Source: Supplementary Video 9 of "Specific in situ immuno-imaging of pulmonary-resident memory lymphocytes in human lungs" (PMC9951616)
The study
The authors pass an optical fibre (Panoptes) through a bronchoscope into whole donor human lungs ventilated outside the body, and image with KronoScan, which records fluorescence intensity and lifetime together. Fluorescent antibodies can be delivered through a channel in the fibre.

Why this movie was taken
It is captioned as baseline imaging in the alveolar space before antibody delivery, but the text also cites it for the delivery and the file label reads "TRMdelivery3", so it is unsure whether delivery is included. The label suggests CD69-FITC (green) with CD103-PE-Dazzle (red). Panels, left to right: green intensity, green lifetime, red intensity, red lifetime. Green (498-565 nm) collects tissue autofluorescence (elastin, collagen) and FITC; red (620-764 nm) collects PE-Dazzle. Colour bars: intensity 10-120 counts; lifetime 0-5 (unit not printed). Imaging is about 3 frames per second; printed stamps, probably clip start times, run from 13:47:00 to 13:47:40. Scale bar 100 µm.

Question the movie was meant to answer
What do intensity and lifetime look like in each channel in this part of the lung, and do they change during the recording?

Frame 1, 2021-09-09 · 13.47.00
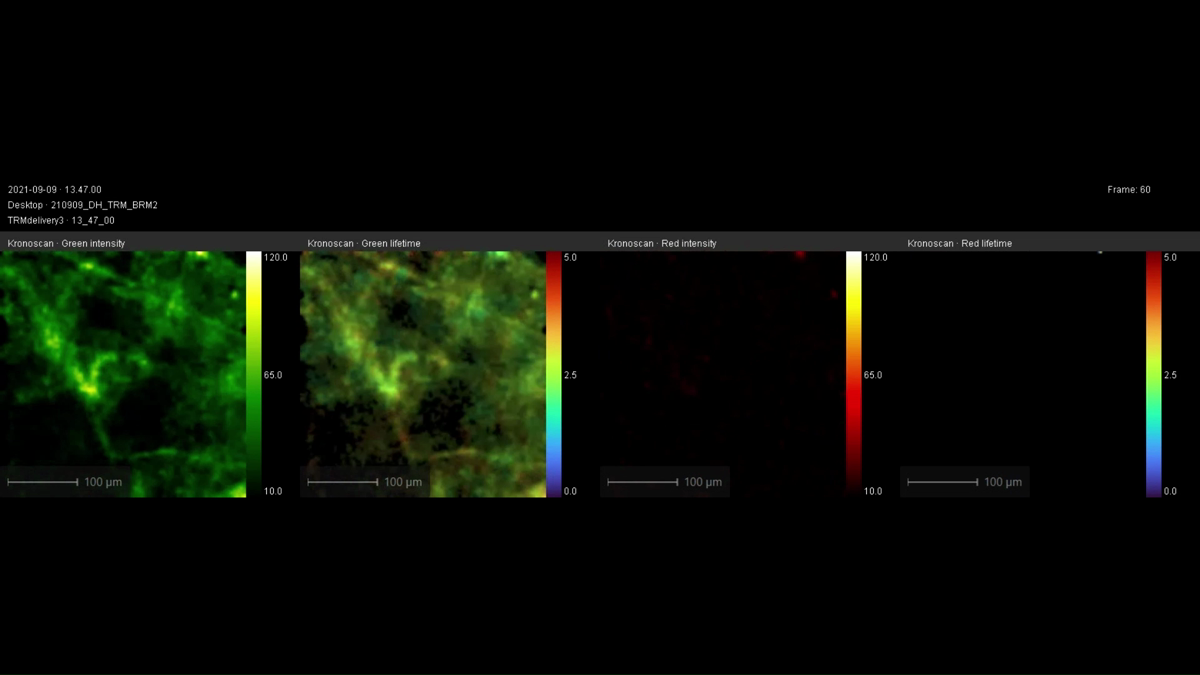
The lung's gas-exchange surface lies against the fibre tip: alveolar airspaces divided by thin septa, where capillaries and epithelium are carried on an elastin and collagen scaffold. Elastin lets the walls stretch and recoil with each ventilator breath, while collagen limits the stretch. Tissue-resident memory T cells can lodge in this tissue. In other work, CD69 holds them there by blocking the S1PR1 exit signal, and CD103 pairs with β7 integrin to bind epithelial E-cadherin (PMC5879098). If the label is right, CD69-FITC and CD103-PE-Dazzle would mark such cells, ideally as compact bodies positive in both channels.

At this moment the scaffold dominates. Branching fibres converge on a bright junction, and a slender strand runs from it between dark pockets tens of micrometres across, probably airspaces or weakly fluorescent tissue. Most green lifetimes fall around 2.2-2.9, with the slender strand toward the longer end. This spread suggests mixed matrix composition, as expected from autofluorescence, though green signal alone cannot exclude some FITC. The red channel is nearly empty, with only faint specks near the edge and almost no displayed lifetime, so there is no convincing CD103 labelling. That fits a baseline state, but unlabelled T cells would be invisible, so their absence cannot be inferred.

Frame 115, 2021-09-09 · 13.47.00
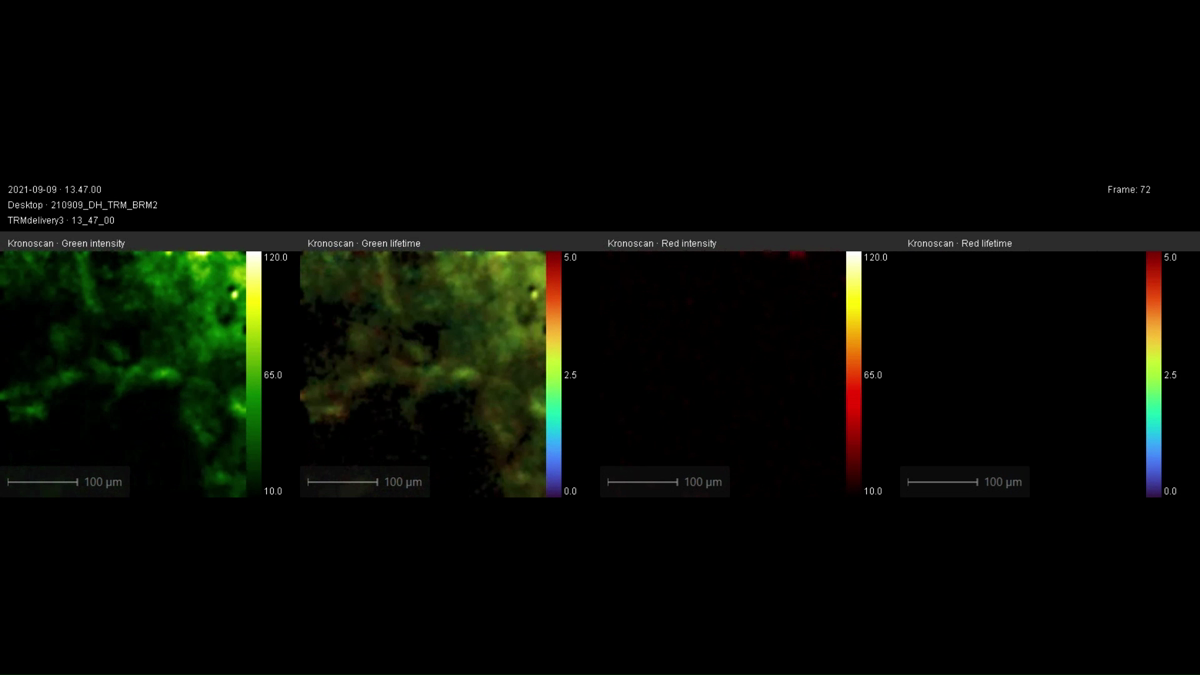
The lung is moving across the fibre tip, so different stretches of septum come into view within about 4 seconds; the scaffold itself is not being remodelled. A three-way junction of bright matrix strands sharpened first, where neighbouring alveolar walls probably meet. A curved, rim-like band followed, perhaps elastin around an alveolar opening, then dimmer tissue, and now a thin strand bordering a dark space. Ventilation is the likely driver, though fibre movement could do the same, and no repeating breath cycle is evident yet.

Intensity falls and recovers as tissue passes, while the bright strands keep lifetimes of roughly 2.5-3. The change is therefore probably in how much matrix lies in view, not in fluorophore type. Dim areas look more mixed, partly because few photons make lifetime noisy. The PE-Dazzle channel remains nearly empty, even over the brightest strands, so this matrix adds almost nothing to it. A small bright body near the field's edge, with a red speck, recurs in place while tissue moves, so it probably belongs to the fibre, not to a CD103-bearing cell.

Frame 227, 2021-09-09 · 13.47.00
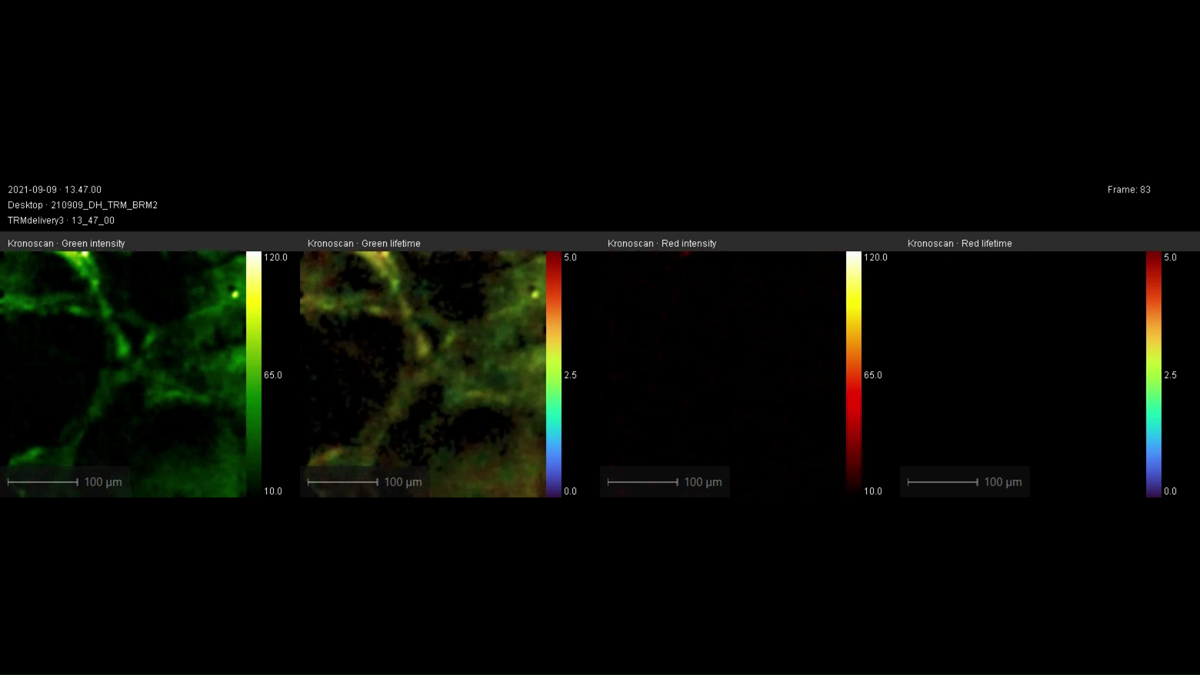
The lung slides quickly across the fibre and then nearly halts, so this stretch of septum shows both a moving and a resting phase within about 4 seconds. An arched matrix strand replaces the dim tissue within one frame, shifts and flattens as a branch joins it, then gives way to a junction of several septa around dark, probable airspaces. That junction barely moves over the last few frames. Elastin-rich walls being pulled by a breath and then held would do this, but a different stretch of wall coming into view would look similar.

Strand lifetimes stay near 2.5-3, consistent with matrix autofluorescence. The compact body near the field's edge, about 10-15 µm across, stays fixed while septa pass, with occasional faint red signal, so it is probably on the fibre rather than a resident T cell. The septa themselves give no red signal above the display floor, even where they shine brightest, so nothing here suggests CD103 labelling.

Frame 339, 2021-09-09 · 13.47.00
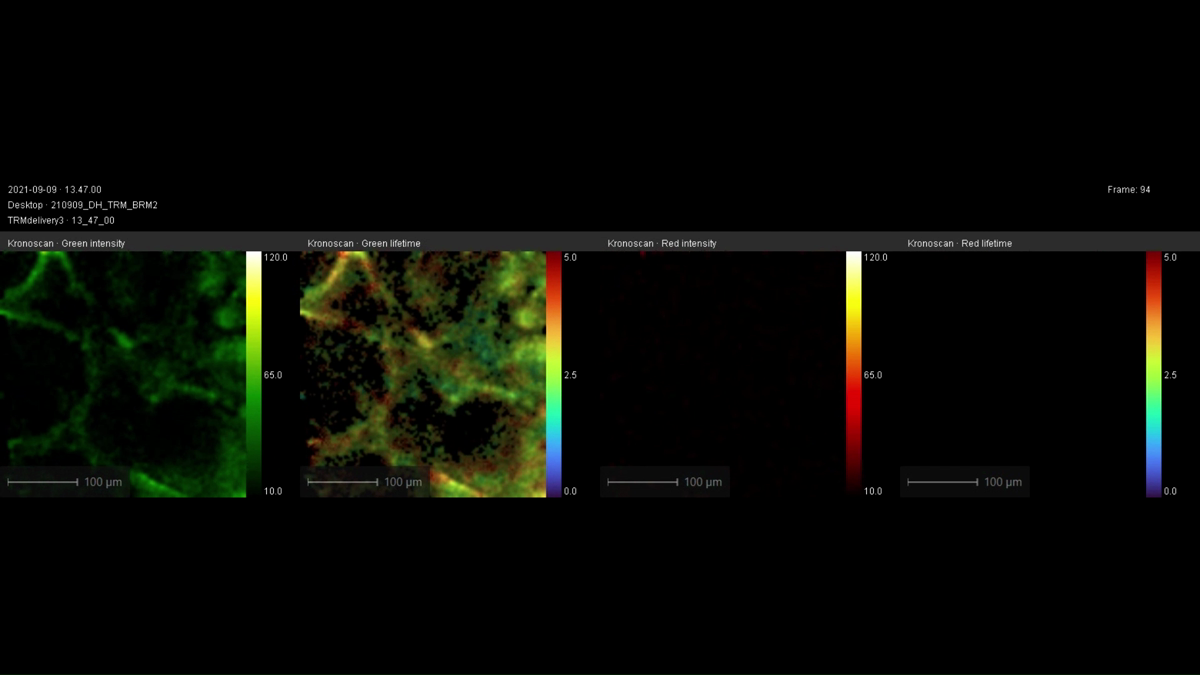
The septal network now flexes gently in place instead of sweeping past, as walls resting against the fibre would if the lung were moving only slightly. Over about 4 seconds the same septa tilt and shift around the same dark, probable airspaces. Where they meet, a segment of matrix lights up as a rod about 40 µm long, shortens to a compact spot, then dims. It probably is a thick elastin bundle, perhaps crumpled or turned end-on, passing through focus.

A labelled T cell would also look compact, but this spot begins as part of a strand, seems larger than a lymphocyte at roughly 20 µm, and keeps the strands' lifetime of about 2.7-2.9. Its matching red signal is barely above background and more likely reflects broad autofluorescence than CD103, though FITC cannot be excluded.

Beside it, a patch nearer 2.4 persists through several frames, suggesting different tissue composition, possibly more cellular. The final spread of lifetimes accompanies fainter signal, so it is probably photon noise. The fixed edge body also fades, so its brightness is not constant.

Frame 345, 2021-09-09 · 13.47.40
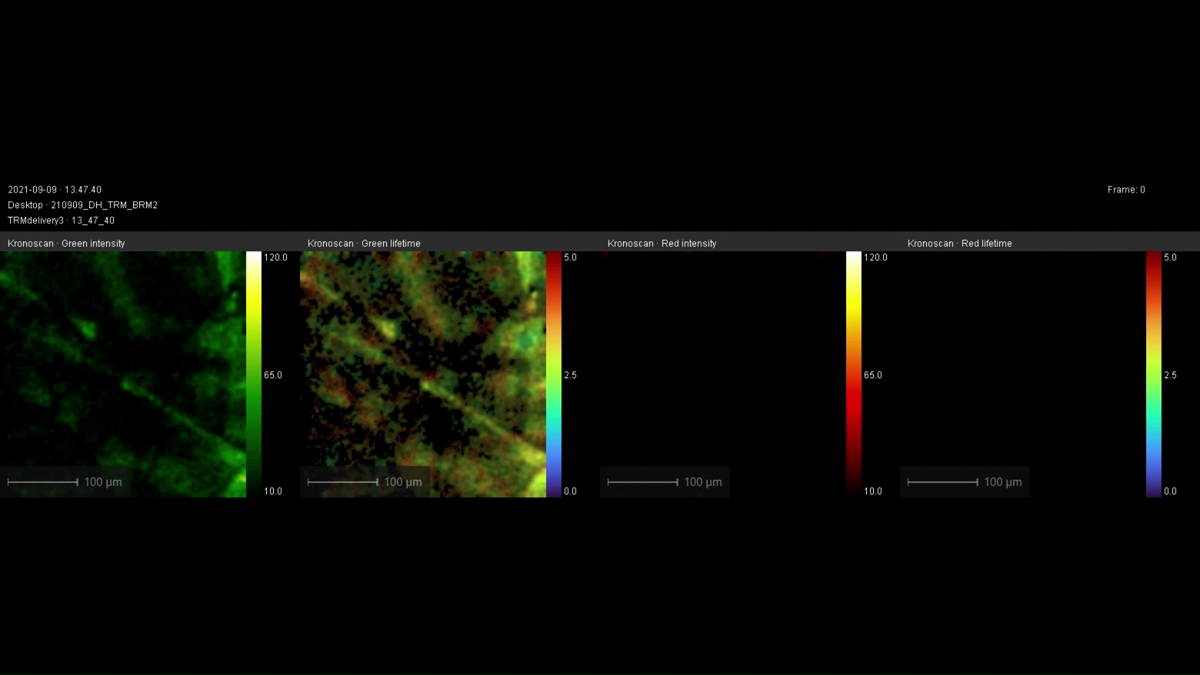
A different stretch of alveolar wall now lies against the fibre. The stamp has jumped to a new clip and the frame counter has restarted, so the tissue in between was not recorded, and the loss of the earlier network cannot be read as remodelling. Here a thin, nearly straight matrix strand runs for well over 100 µm between dimmer, hazy tissue and dark, probable airspaces. An elastin-rich fibre pulled taut by lung inflation could look like this, as could a septum seen edge-on.

A compact body about 20 µm across sits beside the strand, with a faint tail. It could be a bent matrix bundle or an autofluorescent alveolar macrophage; it looks large for a lymphocyte, and one frame cannot settle it.

Its lifetime and the strand's, mostly about 2.5-3, match the first clip's matrix. The PE-Dazzle channel is essentially empty, so nothing here indicates CD103 labelling or antibody arrival, although FITC within the green signal cannot be excluded.

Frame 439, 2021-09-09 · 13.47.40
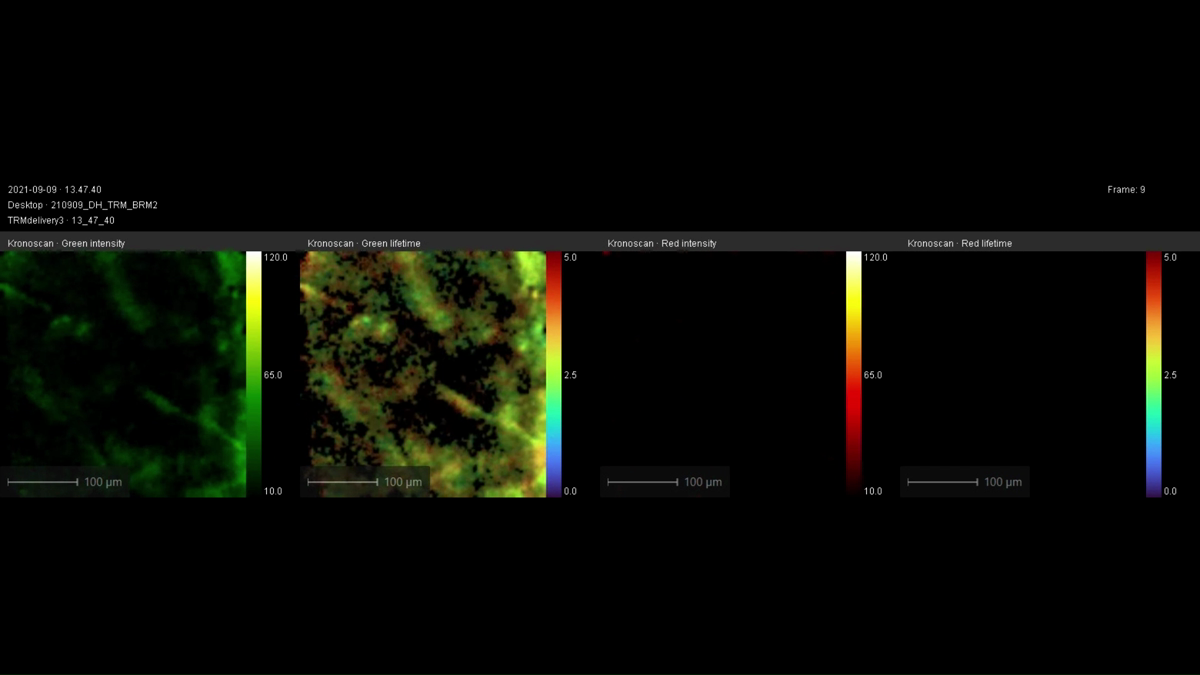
The alveolar wall rests almost still against the fibre for about 2 seconds, then slips or tilts near the end, probably as the ventilated lung moves. The long strand first holds its course while parts of it brighten and fade, as a thin elastin-rich fibre would when drifting through focus. By the last frame its far half is lost, a short segment stands out, and tissue at the field's edge brightens. This looks like a change in contact or depth rather than a broken fibre.

The compact body keeps its tail and its place beside the strand, then gives way to fainter, displaced patches as the wall shifts. It therefore probably belongs to the tissue, not the fibre. The tail favours a matrix bundle, though a macrophage remains possible. Its lifetime rises from about 2.8 to 3.4 within a second and returns near 2.8, so this is no lasting change.

The PE-Dazzle channel stays essentially empty, giving no sign of CD103 labelling or antibody arrival.

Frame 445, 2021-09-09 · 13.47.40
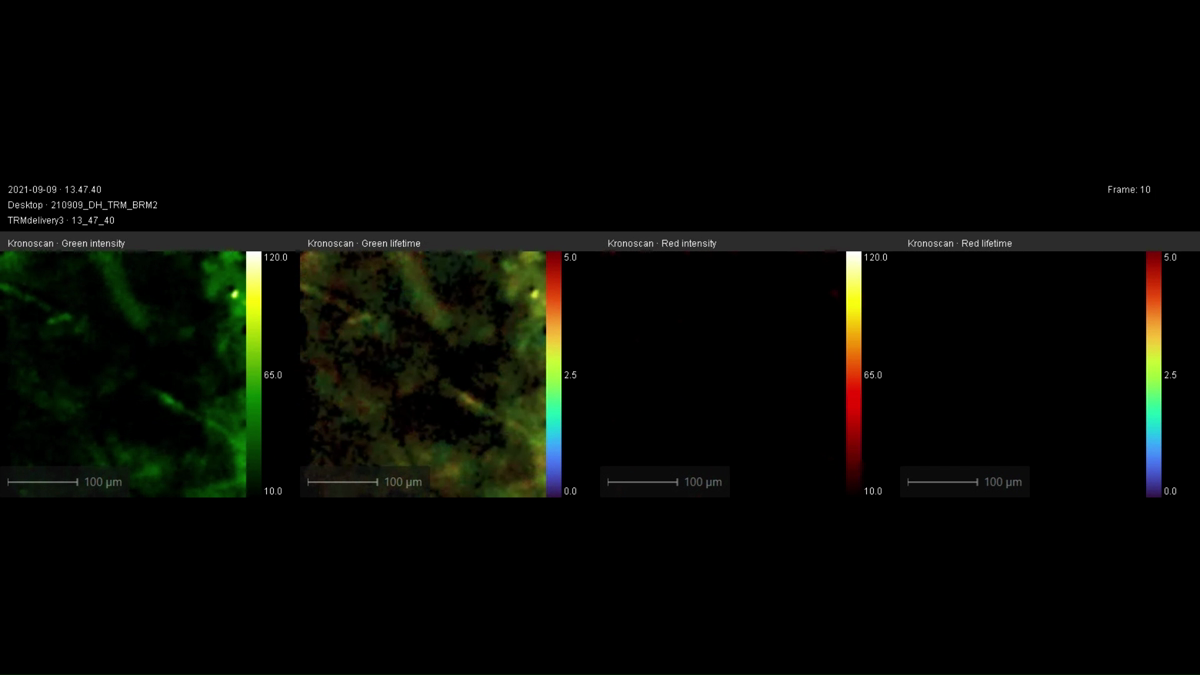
The alveolar wall has settled again after its slip. Over about a third of a second, the short strand segment and the broader band of septum stay almost in place, while thin fibres sharpen, as they would with a small change in depth. The patches near the former compact body now form a short streak, which slightly favours bent matrix over a macrophage.

A compact body, roughly 10 µm across, brightens sharply at the field's edge, with a barely visible PE-Dazzle-channel speck. Its size would suit a lymphocyte, but it lies exactly where the fixed edge body lay in the first clip, although the tissue is now different. It is therefore almost certainly material on the fibre, not a CD69/CD103 T cell. Its green lifetime, near 2.8, also overlaps the matrix, and the red signal yields no displayed lifetime.

The surrounding lifetime map looks darker, but tissue intensity has not fallen similarly, so this is probably display scaling to the bright spot.

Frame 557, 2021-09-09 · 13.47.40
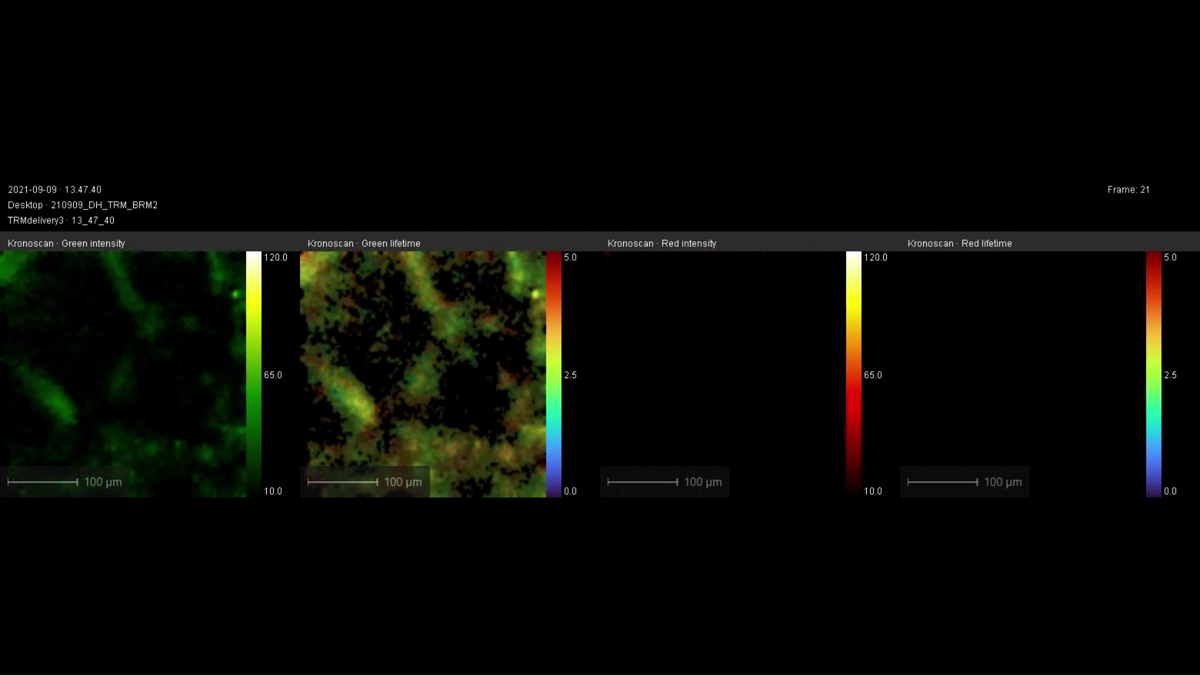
The alveolar wall shifts again over about 4 seconds, fastest near the middle, then partly settles. The thin strand slides toward the field's edge and fades, while a broader band of matrix, roughly 70-110 µm long, appears on the other side of the dark pocket and stays. The earlier upper band remains nearly in place and a faint bridge develops between them, giving the look of septa framing airspaces. Because the structures do not move together, the tissue is probably tilting, deforming or changing depth as the lung moves, not simply sliding. The new band's lifetime, about 2.5-3, is within the matrix range seen before.

The compact edge body stays put as the strand leaves, as material on the fibre would, and its faint PE-Dazzle-channel speck disappears as it dims. The lifetime map brightens as this spot fades, supporting the display-scaling explanation. CD103 labelling remains unshown.

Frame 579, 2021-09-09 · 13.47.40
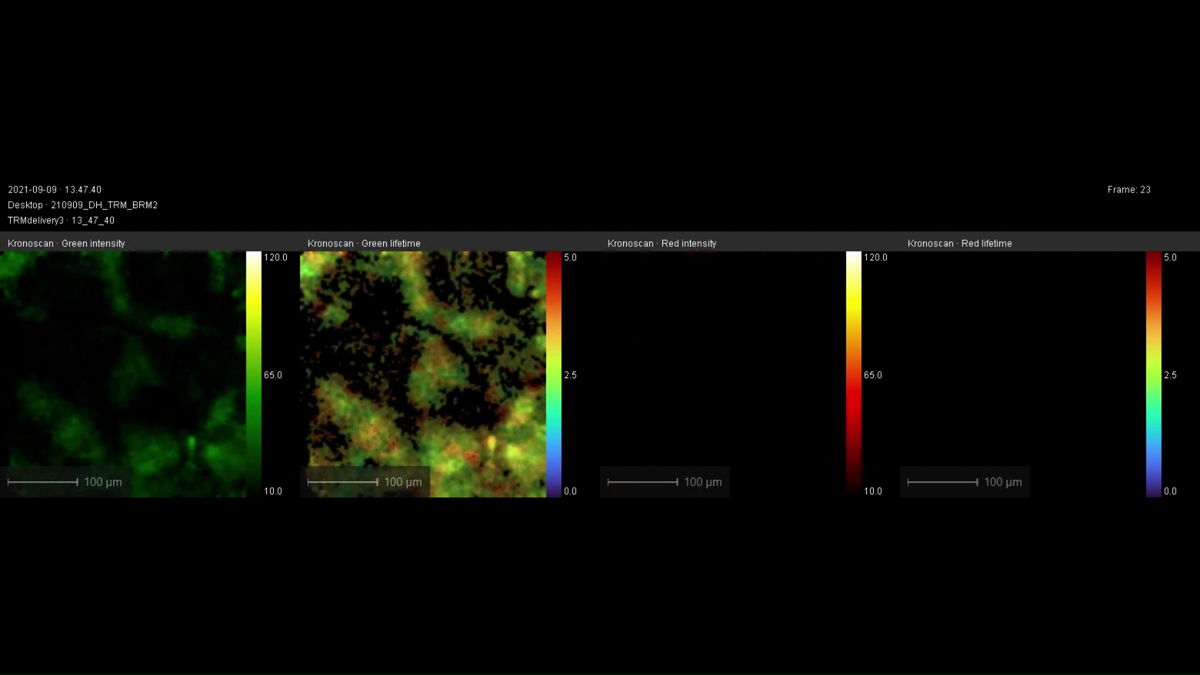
The alveolar wall deforms quickly over about two-thirds of a second, bringing broader tissue against the fibre. The matrix band across the dark pocket first contracts to a compact patch, then spreads into a dim, diffuse one. The upper septum gains a sideways arm, while the bridge widens into a roughly triangular patch separated from it. Septa rotating from edge-on to more face-on would explain this, perhaps during a breath; remodelling would be far slower.

A small elongated body, about 10 by 18 µm, brightens within the tissue near a faint earlier spot and develops a tail. Its small shift between frames suggests a tissue structure. A cell is possible, but the tail and a lifetime near 3 also fit a matrix fibre. The edge body on the fibre is only dim now, as it has been at times before.

Lifetimes become patchier but mostly remain near 2.5-3, and the PE-Dazzle channel stays empty. Neither CD103 labelling nor antibody arrival is shown.

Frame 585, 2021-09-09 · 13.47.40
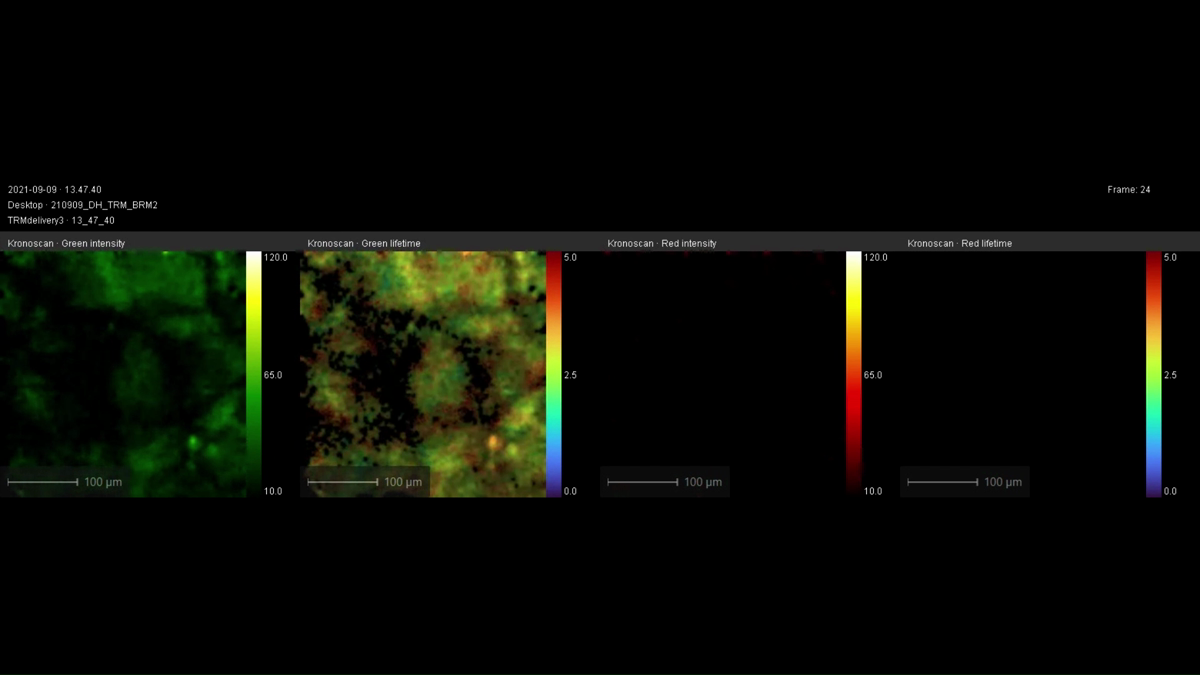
The lung presses a new, broader face of tissue against one side of the fibre within about a third of a second. A hazy sheet more than 150 µm wide replaces the narrow septum there, while tissue at the opposite side fades. The central patch rounds from a triangle to an oval but stays in place, as does the sideways arm. That pattern fits local tilting or compression of the alveolar wall, perhaps during a breath, better than uniform sliding. The sheet could be a septum turned face-on, or several walls pressed together.

The sheet's lifetime, mostly about 2.7-3.1, matches earlier matrix, and it adds no red signal, so its brightness probably reflects more tissue in view rather than antibody arriving.

The small body stays put but loses most of its tail, becoming about 10 by 17 µm, with a lifetime nearer 3.4. A cell would suit this shape, and so would a fibre seen end-on. In the paper's recording after antibody delivery, brightly labelled bodies have shorter lifetimes, about 2.1-2.4, so a CD69-FITC-labelled cell is unlikely. It has no PE-Dazzle-channel partner; the faint specks at the field's edge are not CD103 evidence.

